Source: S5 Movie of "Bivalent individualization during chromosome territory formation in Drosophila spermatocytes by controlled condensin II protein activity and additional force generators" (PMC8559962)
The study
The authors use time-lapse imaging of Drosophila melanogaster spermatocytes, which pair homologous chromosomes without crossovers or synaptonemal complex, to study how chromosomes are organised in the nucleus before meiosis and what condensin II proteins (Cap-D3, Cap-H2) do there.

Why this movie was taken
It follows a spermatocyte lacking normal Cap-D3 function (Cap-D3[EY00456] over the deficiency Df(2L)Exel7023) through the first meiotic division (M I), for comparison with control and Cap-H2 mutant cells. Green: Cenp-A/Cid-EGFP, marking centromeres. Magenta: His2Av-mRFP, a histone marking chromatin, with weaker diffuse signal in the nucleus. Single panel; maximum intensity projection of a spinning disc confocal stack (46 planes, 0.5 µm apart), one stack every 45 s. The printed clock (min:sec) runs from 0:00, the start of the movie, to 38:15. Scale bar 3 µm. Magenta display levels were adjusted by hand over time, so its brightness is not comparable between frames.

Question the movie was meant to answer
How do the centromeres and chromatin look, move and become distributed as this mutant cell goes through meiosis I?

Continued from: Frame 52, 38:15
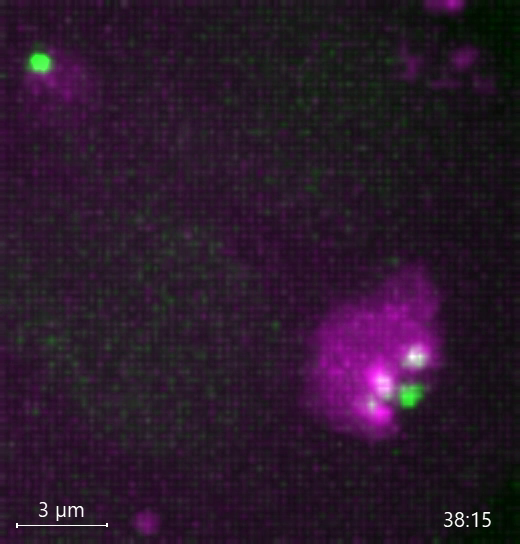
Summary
In fly male meiosis I, spindle microtubules pull the homologs of each bivalent to opposite poles. This needs the bivalents separate from one another, which condensin II is thought to promote. In this Cap-D3 mutant cell, about eight centromeres start crowded around one chromatin mass (0:00). The envelope becomes permeable around 3:00. The arms then condense from a diffuse band into a compact mass by 12:45, with most centromeres on one side, probably pulled mainly toward one pole once microtubules engage. Between 12:45 and 16:30 one Cid focus pulls away, and an unequal two-way standoff lasts until about 28:30. Tension then seems to rise, and in anaphase, by about 31:30–33:45, the lone centromere runs poleward, stretching a chromatin strand undetectable by 34:30. The two sides reach about 16.5 µm apart by 38:15. Nearly all the chromatin, now spreading and probably decondensing, goes with the other centromeres. Persistent linkage between bivalents, by entangled DNA or unreleased conjunction, is the likely cause, but one-pole attachment could contribute.

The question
The movie answers partly. It clearly shows that the chromatin moves as one mass without separating into bivalents (12:45, 30:45) and is distributed very unequally: one Cid focus with a faint wisp goes to one side, while the mass and about four Cid foci go to the other (38:15). It also shows centromeres crowded from the start (0:00), and a probable bridge at 33:45. In the study's control movie, three separate chromatin masses instead come together on the spindle and split into two similar halves. This movie does not establish how many centromeres reached each pole, because spots overlap in projection, or which chromosomes they belong to. Nor does it separate entanglement from faulty attachment, since the spindle is unlabelled. One cell cannot show how typical this is: another Cap-D3 mutant cell in the study divides its centromeres more evenly, with chromatin stretched between the two groups.

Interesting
First, the lone Cid focus leads away with too little chromatin for an average homolog but probably too much for a fourth chromosome: the thread it pulled (33:45) and the cloud it keeps (38:15) hold roughly 4–8% of the chromosomal His2Av, while a fourth is only about 5 Mb (PMC5555453). It may be a larger chromosome torn or only partly freed. The outer focus on the other side carries much less (30:45) and remains a fourth-chromosome candidate. Confidence is low to moderate, given the adjusted display. FISH for each chromosome afterwards would test it.

Second, the cell enters anaphase although most centromeres seem to face one pole, and without obvious delay: about 34 min pass from envelope breakdown to decondensation, against 35 ± 2 min in controls, whereas cells with unpaired homologs take about 17 min longer (PMC7529252). The spindle checkpoint may be satisfied by tension within the linked mass, or overridden. Orientation is inferred, so confidence is moderate. Imaging tubulin with Mad2 or BubR1 would help.

Third, chromatin around centromeres is dense early (0:00) and stays dense as the rest loosens (38:15). Pericentromeric compaction may depend less on Cap-D3. Confidence is low, given the adjusted display and heterochromatin's natural density. Fixed-display imaging of heterochromatin and arm markers in control and mutant cells would test it.

